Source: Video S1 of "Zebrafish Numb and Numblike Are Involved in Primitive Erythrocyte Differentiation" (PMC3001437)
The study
The authors inject zebrafish embryos at the 1- to 2-cell stage with a morpholino designed to block translation of both numb and numblike, two known inhibitors of Notch signalling, and examine primitive blood development. Controls receive a standard morpholino with no target in zebrafish.

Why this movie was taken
It is the control for films of numb/numblike morpholino embryos at the same age. It shows the mid-trunk (trunk-tail region) of one living embryo at 48 hours post fertilization, injected with 0.8 pmol of standard control morpholino. It is a single high-magnification bright-field view from a Leica DM6000 B microscope with a DFC 360 FX camera. No fluorescent marker is shown, so colours and shading do not report any gene or protein. The strain used for this film is not stated. There are no labels, clock or scale bar in the frames shown; the frame interval and total duration are not given.

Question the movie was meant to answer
What is the state of blood flow in the trunk-tail region of a control embryo at this age?

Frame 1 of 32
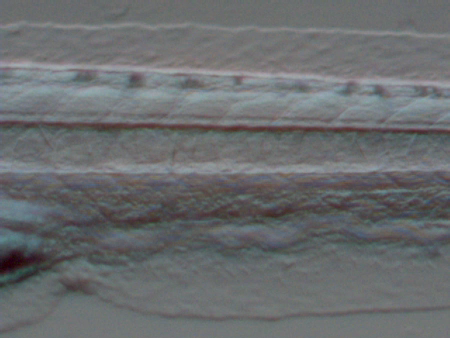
This control embryo has an intact trunk-tail axis with blood vessels laid out beneath it, although one still frame cannot prove that blood is flowing. Lying on its side with its head toward the yolk extension, it has myotomes with oblique boundaries alongside the neural tube, melanophores along the back, and the notochord as a stiff rod below. Just under the notochord the dorsal aorta should carry blood tailward. The caudal vein, ventral to it, should return blood toward the heart, with the textured tissue between them probably being the venous plexus and early caudal haematopoietic tissue. The yolk extension ends near the notch in the ventral fin fold, where the gut and pronephric ducts open.

At 48 hpf, other work shows that the circulating red cells are mostly primitive erythrocytes, born in the intermediate cell mass and driven by a heart that has been beating since about 24 hpf. Numb and Numblike restrain Notch, so the study asks whether primitive blood formation needs them; this embryo keeps both and sets the baseline.

The aorta and the wavy-edged vein look smeared and streaky, unlike the sharper tissue between them. That probably reflects blood cells moving during exposure, which later frames must confirm.

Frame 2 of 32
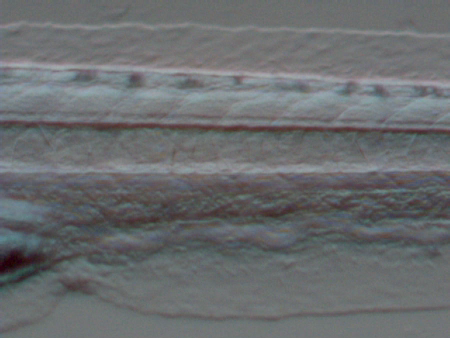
Blood cells are moving through a whole trunk-tail circuit in this control embryo, not only through its two large vessels. The contents of the dorsal aorta, just beneath the notochord, and of the wavy-edged caudal vein have rearranged since the last frame, while the myotomes, notochord and skin stay in register, so a twitch or drift of the embryo does not explain it. Fainter change also follows thin tracks that rise from the aorta across the notochord and myotomes and meet a lengthwise track near the back. Those are the courses of the intersegmental vessels and the dorsal longitudinal anastomotic vessel, so the small trunk vessels are already carrying cells.

Direction can be inferred. Each frame appears to be built from colour exposures taken in sequence, an order supported by a companion film in which single cells can be followed. In the aorta the later exposure places the cell pattern further tailward, by about two fifths of a myotome segment. In the vein the shift is headward but less clearly matched. This fits arterial outflow and venous return. The cells are presumably mostly primitive erythrocytes, and absolute speed remains unknown because the frame interval is not given.

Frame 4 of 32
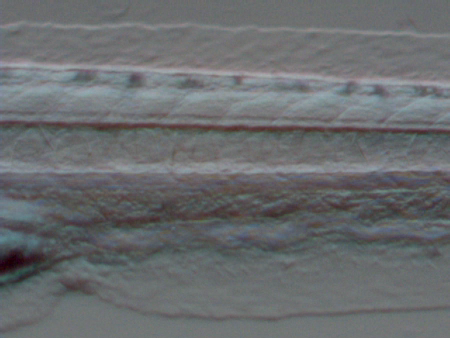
Blood cells keep moving tailward in the dorsal aorta and probably headward in the caudal vein, and the intersegmental vessels still carry cells across the notochord and myotomes. The contents of all these vessels take a new arrangement in each frame, while the myotomes and notochord hold their pattern. The repetition makes a single twitch less likely. Aortic cells stay fast, crossing a third to two fifths of a segment between a frame's first and last colour exposures. Venous cells cover more ground in the middle frame than in this one, an early hint that venous flow is uneven in time. The vein's wavy wall stays in place as its contents change, so the waviness is probably the shape of an open, still-remodelling vessel rather than a passing pressure wave.

Neither large vessel shows an obvious cell-free stretch or a clump that stays put, which fits a good supply of primitive erythrocytes, although smeared cells cannot be counted. In other zebrafish work, embryos at this age do not yet rely on haemoglobin to carry oxygen (PMC8060465), but flow already matters as a mechanical signal that helps blood stem cells form from the aortic wall.

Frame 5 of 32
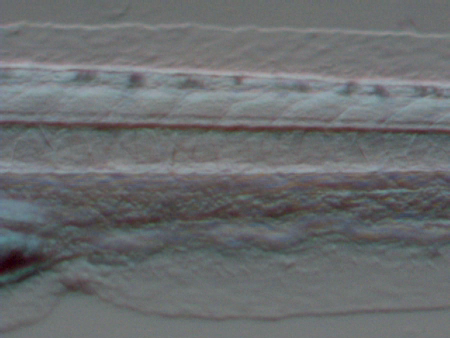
Blood cells keep passing tailward in the aorta, headward in the caudal vein and through the small vessels of the trunk. The contents of all of them have rearranged again, while the notochord's cell borders, the myotome boundaries and the thin line at the aortic floor hold their places. The streaks lie along each vessel, straight in the aorta and following the curves of the vein, as expected if the vessel walls guide the cells. Venous cells cover more distance in this frame than in the last, while aortic cells move about as fast as before.

Toward the tail, a soft streaked area arches above the bend in the vein's ventral wall. It was already there in the first frames, and its streaks run on into the vein on both sides, so it is probably the vein's own lumen. Finer channels within the granular tissue also change, next to dark patches that do not. In other zebrafish work, by 48 hpf most circulating cells use the aorta and the most ventral venous branch, while redundant plexus branches are being closed down (PMC10706262). Neither large vessel looks emptied or blocked.

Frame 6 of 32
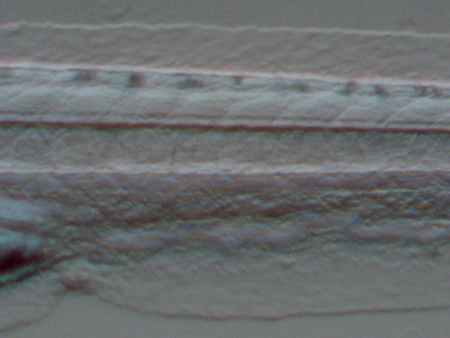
Blood in the caudal vein has slowed while cells in the dorsal aorta keep moving fast. In the vein, the broad, smooth patches of the last frame have given way to shorter, more broken streaks, and cells shift less than half as far between the colour exposures. Cells that travel less far smear less, so this fits a slower phase of pulsatile venous flow, though one change is not a rhythm. The aorta looks somewhat patchier, but its cells still shift tailward by about two fifths of a segment, so its patchiness is a different grouping of cells and not a slowing. Artery and vein therefore need not change speed together.

The notochord and myotome boundaries stay in register and equally crisp. The soft arch above the bend in the vein persists, with streaks that change along with the vein's, as expected for its lumen. The intersegmental vessels and the plexus channels also keep exchanging cells, and no large vessel looks emptied.

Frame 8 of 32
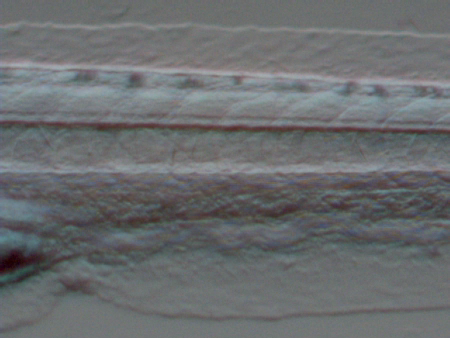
Blood cells in the dorsal aorta have slowed markedly, as they would between heartbeats. Since the last note the aortic contents smoothed into longer streaks, then broke into short, patchy ones by this frame. Over the same step the cells' tailward shift between colour exposures halved, from about a third to about a sixth of a segment. The vein's contents also went from smooth to more finely streaked, with a smaller headward shift. The notochord and myotome boundaries stay equally crisp, so loss of focus does not explain it. Cells driven fast by systole smear further during an exposure than cells slowing in diastole. A heartbeat is the likeliest driver, but the frame interval is unknown, so no rate can be given.

Along the back, cells in the dorsal longitudinal vessel shift headward in this frame, so the small vessels carry flow with a direction of its own. The soft arch above the vein toward the tail keeps changing with the vein. Neither large vessel has emptied.

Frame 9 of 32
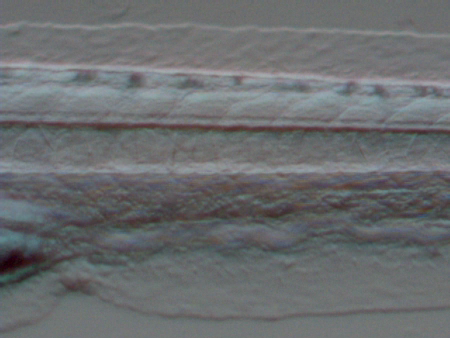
Blood cells in the dorsal aorta have sped up again, moving about twice as far between colour exposures as in the last frame. The aorta's short patches have drawn out into longer streaks, most clearly toward the tail. The caudal vein's fine streaks have given way to broad, smooth patches, and its cells probably move faster too, though they are harder to match. The myotome boundaries and notochord cell borders are as crisp as before, so loss of focus does not explain it. A slow phase followed at once by a fast one fits flow driven by the heartbeat. In other zebrafish work at two days, flow pulses in both vessels, more strongly in the artery (PMC10721208). The unknown frame interval rules out a rate.

Within the granular tissue between the vessels, streaks change along narrow channels while the dark patches beside them stay put. Small plexus channels are therefore probably carrying blood past resident cells and stroma. Aortic flow remains tailward, and neither large vessel has emptied.

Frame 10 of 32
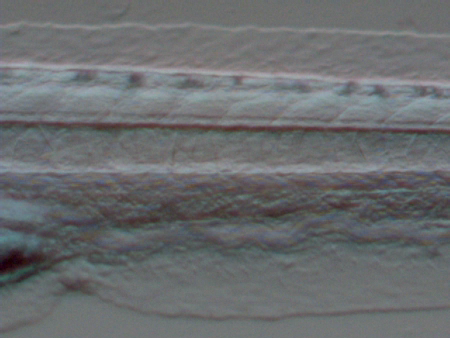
Blood cells in the dorsal aorta have slowed again, to about half the shift of the last frame, and those in the caudal vein have slowed with them toward the tail. The aorta's long streaks have broken into short, patchy ones, and the vein shows somewhat finer streaking although it still looks mostly smooth. The notochord and myotome borders are equally crisp. Slow, fast and slow again in three successive frames is what a heartbeat would produce if the camera caught it near twice per beat. The vein slowing too means that the pulse reaches the venous side here and is not fully damped.

Toward the tail, streaks in the soft area run as one band with the vein, arching over the bend in its ventral wall, which again marks it as the vein's own lumen. Separate plexus channels lie above it in the granular tissue, and their contents also change. Along the back, cells still shift headward in the dorsal longitudinal vessel. Neither large vessel has emptied.

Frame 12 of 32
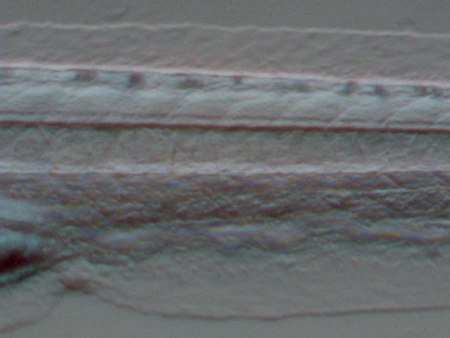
Blood cells in the artery and vein went through another fast and then slow phase, this time in step. The aorta's short patches drew out into longer, smoother streaks and then broke up again by this frame, and its cells' tailward shift doubled and then halved. In the caudal vein the headward shift likewise rose and then fell, as the contents went from smooth to more finely streaked. The notochord and myotomes keep the same sharpness through both frames, so the change belongs to the vessels. A heartbeat that drives both would do this, and no delay across the capillary bed can be read at this sampling.

The notochord cell borders, myotome boundaries and vein wall all keep their places. The vein still narrows and widens at the same bends, so its walls appear stable over this interval while the cells within are replaced. The intersegmental vessels change along with the large ones. There is no lasting gap or fixed clump to suggest blockage, and the heart rate remains unreadable.

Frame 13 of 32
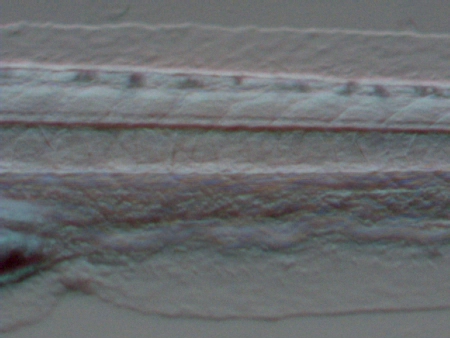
Blood cells in the dorsal aorta have sped up once more, with a tailward shift about twice that of the last frame. The aorta's short patches have drawn out into longer streaks just beneath the notochord. In the caudal vein, fine streaks have merged into broad, smooth bands, which fits faster flow, although too little of its pattern matches between colour exposures to measure a shift. The notochord cell borders and myotome boundaries are unchanged in position and sharpness, so a general loss of focus does not explain the smoothing.

The aorta has now alternated between slow and fast for several successive frames. A regular beat sampled near twice per cycle would do that, and chance regrouping of cells would not be expected to keep such order. The granular tissue keeps its dark patches while the channels among them change, most strongly toward the tail. Both large vessels stay filled along their visible length, with no fixed clump.

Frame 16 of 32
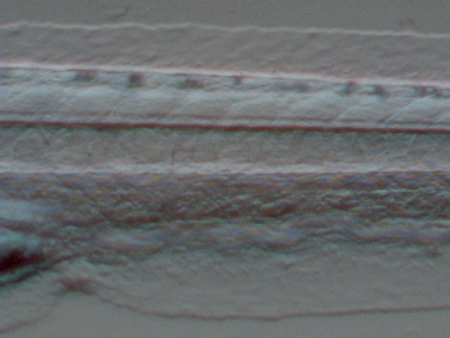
Blood cells keep flowing tailward in the dorsal aorta and headward in the caudal vein, with the aorta still pulsing between slow and fast. The aortic contents break into short patches with a small tailward shift, smooth out so far that the cell pattern no longer matches between colour exposures, then break up again with a small shift. The middle, smooth state is probably a fast phase, but its speed cannot be measured. The vein's shift rises and falls at the same steps. The notochord cell borders and myotome boundaries stay in place and equally sharp throughout.

The alternation is confined to the blood vessels, and the distance cells move changes along with their texture. Compression alone would soften the streaks without doubling the cells' displacement, so a heartbeat sampled near twice per cycle remains the better explanation. The rate still cannot be read without the frame interval. Both large vessels stay filled without a fixed clump, consistent with a supply of primitive erythrocytes in this control.

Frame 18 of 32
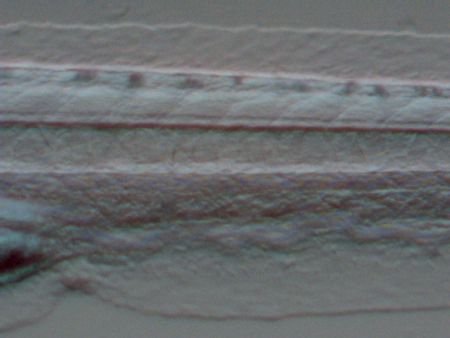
Blood keeps flowing at a broadly steady, pulsing state. The frames at either end of this interval are both slow phases, in which aortic cells shift tailward by only about a sixth of a segment. In between, the aorta smoothed so much that no shift can be measured, which is probably a fast phase, while the caudal vein's shift rose and fell around it. Fine streaks in the aorta and the vein's bands toward the tail have regrouped, whereas the notochord cell borders and the main dark patches between the vessels match, so cells are being replaced within fixed walls.

An oblique line crosses the aorta toward the tail in nearly the same place at both ends of the interval. It slants like the ventral arm of a myotome boundary, so it is probably muscle lying over the aorta and not a patch of cells. The intersegmental vessels and the dorsal longitudinal vessel also change their contents. Neither large vessel visibly widens, collapses or empties, which fits sustained circulation in this control.

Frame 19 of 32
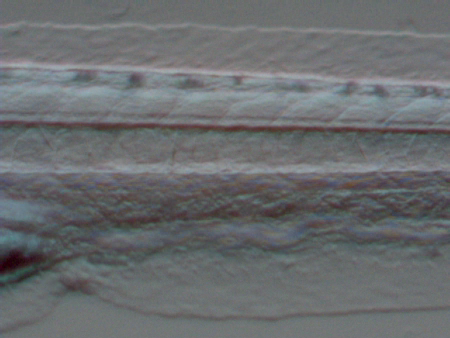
Blood cells stay in a slow phase for a second frame in a row, so the strict slow-fast alternation has slipped. Aortic cells shift tailward only slightly further than in the last frame, and venous cells also remain slow. A heartbeat and a camera interval that do not divide exactly would drift against each other and cause such a slip, whereas a fault that strikes every second frame would not. In the aorta, fine streaks have regrouped into coarser, lengthwise ones just beneath the notochord.

In the caudal vein the mixed streaks have merged into a smoother band that curves with the dip in its ventral wall. At this vessel size viscosity dominates and flow is expected to be laminar, so cells would track a curved wall without swirling, although no single cell's path can be followed here. Between the vessels, a small ring-like outline and the dark patches near the vein's dorsal edge hold their places. They are probably resident cells or plexus walls, standing beside channels whose contents keep changing.

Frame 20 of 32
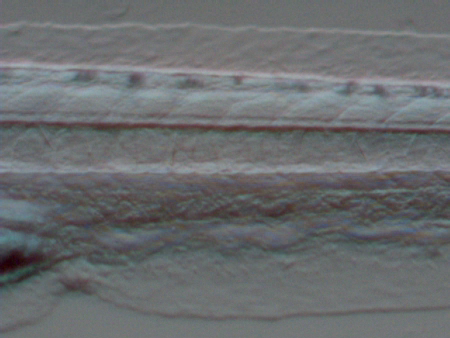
Blood cells in the dorsal aorta have returned to a fast phase, with about twice the tailward shift of the last frame. The coarse streaks toward the tail have given way to a smoother, lengthwise texture, as expected when cells travel further during each exposure. Static tissue such as the notochord keeps its sharpness, so the smoothing comes from the blood. In the caudal vein the cells in the curved band have regrouped, with a distinct streak now lying along the dip in the ventral wall toward the tail. Each band is thus a passing arrangement of cells, but successive bands follow the same bends.

The thin line at the aortic floor stays in place, so the artery shows no visible widening or narrowing as its cells speed up. The wall may still move by less than this film can resolve. The intersegmental vessels and plexus channels keep changing, and both large vessels remain filled, consistent with sustained, pulsing circulation in this control.

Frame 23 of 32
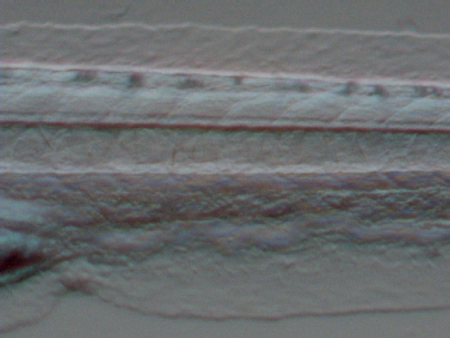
Blood cells stay fast in the dorsal aorta through this interval, while flow in the caudal vein slows for one frame and speeds up again. Aortic cells shift tailward by about a third to two fifths of a segment in each frame, so the artery was not caught in a slow phase. In the vein toward the tail, the distinct band in the last frame fades, partly re-forms in the slower frame and then softens into a broader smear as the headward shift grows. Artery and vein therefore do not always change in step. A delayed or differently shaped pulse on the venous side could explain that, but the sampling is too coarse to measure a delay.

An oblique line just beneath the notochord toward the tail stays in nearly the same place while the streaks around it change. It slants like the ventral arm of a myotome boundary and is probably muscle overlying the aorta. The vein's wavy wall and the dark patches above it stay in place, the intersegmental vessels still carry cells, and neither large vessel empties.

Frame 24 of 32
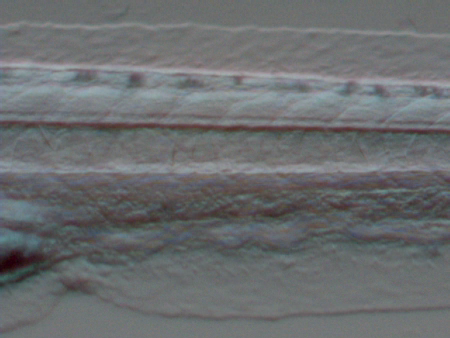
Blood cells slow in the caudal vein while the dorsal aorta stays in a fast phase. In the vein, the broad smooth smear has broken into finer, mottled patches and the headward shift has roughly halved. The scalloped ventral wall stands out a little more clearly. The scallops lie where they did before, so this is more likely a change in the cells lying against the wall than the wall itself moving. In the aorta, the patches beneath the notochord have regrouped into a more even lengthwise texture, and the tailward shift is about a third of a segment, much as before. The two vessels are again out of step.

The dark patches between the vessels and the notochord cell borders stay in register. The oblique line beneath the notochord toward the tail is fainter now, as would happen if fast-moving blood behind it changed the contrast. Both vessels still look filled, as expected if primitive erythrocytes are circulating in this control.

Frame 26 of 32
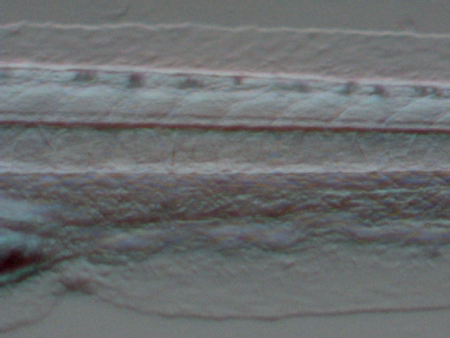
Blood cells in the dorsal aorta have dropped back into a slow phase, with half the tailward shift of the frame before. The aorta's even, lengthwise texture becomes finer and more broken beneath the notochord, as in earlier slow frames. The notochord and myotomes keep nearly the same sharpness, so recording quality explains little of this. In the caudal vein toward the tail, the distinct band above the ventral wall fades and the contents merge into a paler, smoother band that follows the same bends. Its shift is ambiguous in this frame, so venous speed is left open.

The oblique line beneath the notochord toward the tail is clearer again, in almost the same place, while the streaks around it have changed. Cells carried along the aorta would not keep returning to one spot at one slant, so this favours fixed tissue, probably overlying muscle. The intersegmental vessels stand out again as their contents change, and both large vessels remain filled between stable walls.

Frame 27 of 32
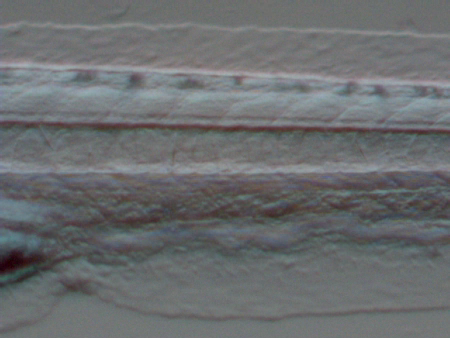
Blood cells in the dorsal aorta have sped up again, with nearly twice the tailward shift of the last frame. Toward the tail, the fine, broken streaks have merged into longer, smoother ones above the same thin floor line. In the caudal vein, the remaining narrow streaks have blended into a broad, even band between its unchanged bends, and its cells shift headward by about two fifths of a segment, as in earlier fast phases. The notochord and myotomes keep nearly the same sharpness, so the smoothing can be read mainly as faster flow. The main dark patches between the vessels still match the last frame, while the lengthwise aortic streaks do not, so cells are being replaced within fixed walls.

The oblique line beneath the notochord remains in nearly the same position as the streaks around it change, adding modest support for overlying muscle. Both vessels stay filled without a visible gap or fixed clump, as expected for sustained circulation in this control.

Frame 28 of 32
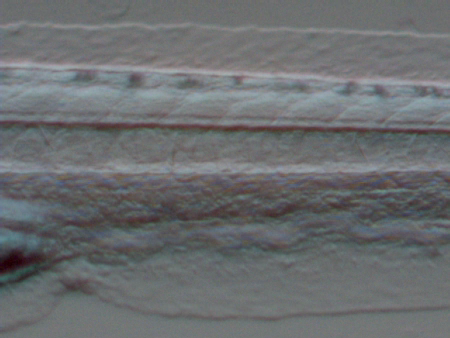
Blood cells have slowed in both large vessels, another slow phase of the pulse. Near the end of the yolk extension, the aorta's long, smooth streaks have broken into short, patchy ones just beneath the notochord, and the tailward shift has nearly halved. In the caudal vein, the broad, even band has separated into uneven patches between the same bends, with a smaller headward shift. The notochord cell borders and the dark strip along the vein's dorsal edge keep their places and sharpness.

Fine texture between the vessels has also changed, especially on this trunkward side, along a narrow channel that runs through otherwise fixed tissue. It is probably a plexus channel carrying blood. The intersegmental vessels and the vessel along the back show the same replacement of contents, so the slow phase is not a stop. The oblique line beneath the notochord toward the tail is harder to pick out among the new streaks, so this frame adds no support for overlying muscle. Neither vessel empties.

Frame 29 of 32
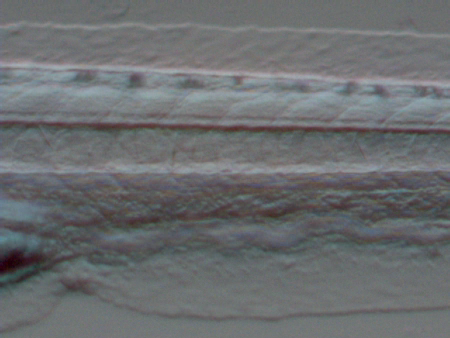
Blood cells have sped up in both large vessels, with about twice the shift of the last frame, tailward in the aorta and headward in the caudal vein. Near the end of the yolk extension, the aorta's short patches have given way to a smoother, lengthwise texture, and the vein's uneven patches have blended into a more even band between the same bends. The notochord cell borders and the dark strip above the vein stay in register and just as sharp, so the smoothing reflects faster cells. Slow and fast frames are alternating again, now in both vessels together.

With the aortic patches gone, two faint oblique lines show just beneath the notochord on this trunkward side. They slant ventrally and tailward, as the ventral arms of myotome boundaries do, and lie roughly one segment apart. Segmental spacing is not expected of passing cells, so this renews support for muscle overlying the aorta. Neither vessel empties.

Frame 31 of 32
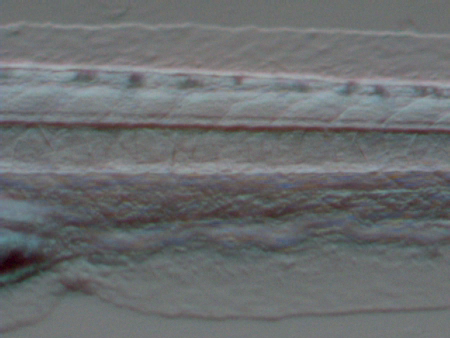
Blood keeps circulating through the trunk-tail network to the end of this interval, with one more slow then fast phase. Aortic cells shift tailward by about a sixth of a segment and then about a third, and venous cells' headward shift grows at the same step. In the vein toward the tail, the even band breaks into several streaks and then regroups into a broader band with a thin streak along its arch. The aortic floor, dark patches and notochord cell borders hold their places.

Pooled over the frames so far, four of the intersegmental vessels also show a direction. Cells move dorsally in two, which are probably arterial, and ventrally in two others, which are probably venous. Between an arterial and a venous one, the vessel along the back carries cells headward, which completes a small loop from aorta to back to vein. Others are too weak to call. The tailward oblique line beneath the notochord stays in nearly the same position, again favouring overlying muscle. Neither large vessel empties or holds a fixed clump.

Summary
This 48 hpf control embryo keeps blood circulating through its whole trunk-tail network from frame 1 to frame 31 (frame 32 repeats frame 31; the frame interval is unknown). Cells run tailward in the dorsal aorta and headward in the caudal vein. They also pass through at least seven intersegmental vessels, the dorsal longitudinal vessel along the back and small plexus channels between the large vessels. All these contents change in every interval, while the myotomes, notochord, skin and vein wall stay in register. The moving cells are presumably mostly primitive erythrocytes. Direction is inferred from the small shift of cells between a frame's successive colour exposures, whose order was supported by cells that can be followed in a companion film.

Aortic flow pulses. Cells shift by a third to two fifths of a segment per frame's exposures in frames 1 to 7, then alternate between about a sixth (frames 8, 10, 12, 14, 16, 18) and about a third or more between them. The alternation slips at frames 19 to 20, stays fast to frame 25, then returns (slow in 26, 28 and 30). The vein also alternates, sometimes in step. Static tissue does not change sharpness with it, so a heartbeat sampled near twice per cycle is the likeliest cause. Flow did not start, stop or reroute.

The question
The movie answers the question. Blood flow in the trunk-tail region of this control is present, sustained, pulsatile and correctly directed, and it reaches the small vessels. Frames 8 to 12 show the pulse best, and any comparison of well-separated frames shows replacement of cells. Absolute speed, heart rate and red cell number cannot be read, because the interval is unknown and cells are too crowded to follow. One embryo cannot represent all controls. By the same measure, the companion morphant film described as having no circulating cells shows no moving cells in the large vessels. The one described as having few cells shows scattered single cells, tailward in the aorta and headward in the vein, and none detected in the intersegmental vessels. The contrast is therefore mainly in the number of cells carried.

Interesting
1. Four intersegmental vessels show a direction when frames 1 to 31 are pooled. Two carry cells dorsally and two ventrally, and cells in the vessel along the back run headward from an arterial toward a venous one. Other work shows that these vessels all begin arterial and are remodelled into arteries and veins in nearly equal numbers, with flow and Notch helping to set the outcome (PMC6294260). Since Numb restrains Notch, it would be worth asking whether the balance shifts in morphants. One gap of about two segment lengths shows no moving cells and may hold an unperfused or out-of-focus vessel. Confidence is moderate. A gata1 and fli1a double reporter filmed at high speed would test it.

2. The caudal vein keeps a scalloped ventral wall while plexus channels above it still carry blood past fixed dark patches. In other work, by 48 hpf most cells use the aorta and the most ventral venous branch, and redundant plexus branches are closing (PMC10706262). The channels seen here may be branches not yet closed. I am confident that they carry moving cells but not of their fate. Time-lapse of an endothelial reporter from 36 to 72 hpf would follow them.

3. Vein and aorta slow together in some frames, but in frames 2 to 7 and 20 to 24 the vein alternates while the aorta stays fast. A delayed or reshaped pulse across the capillary bed could do this. Confidence is low, since single-frame venous shifts are noisy. Filming at 100 or more frames per second with simultaneous heart imaging would measure any delay.

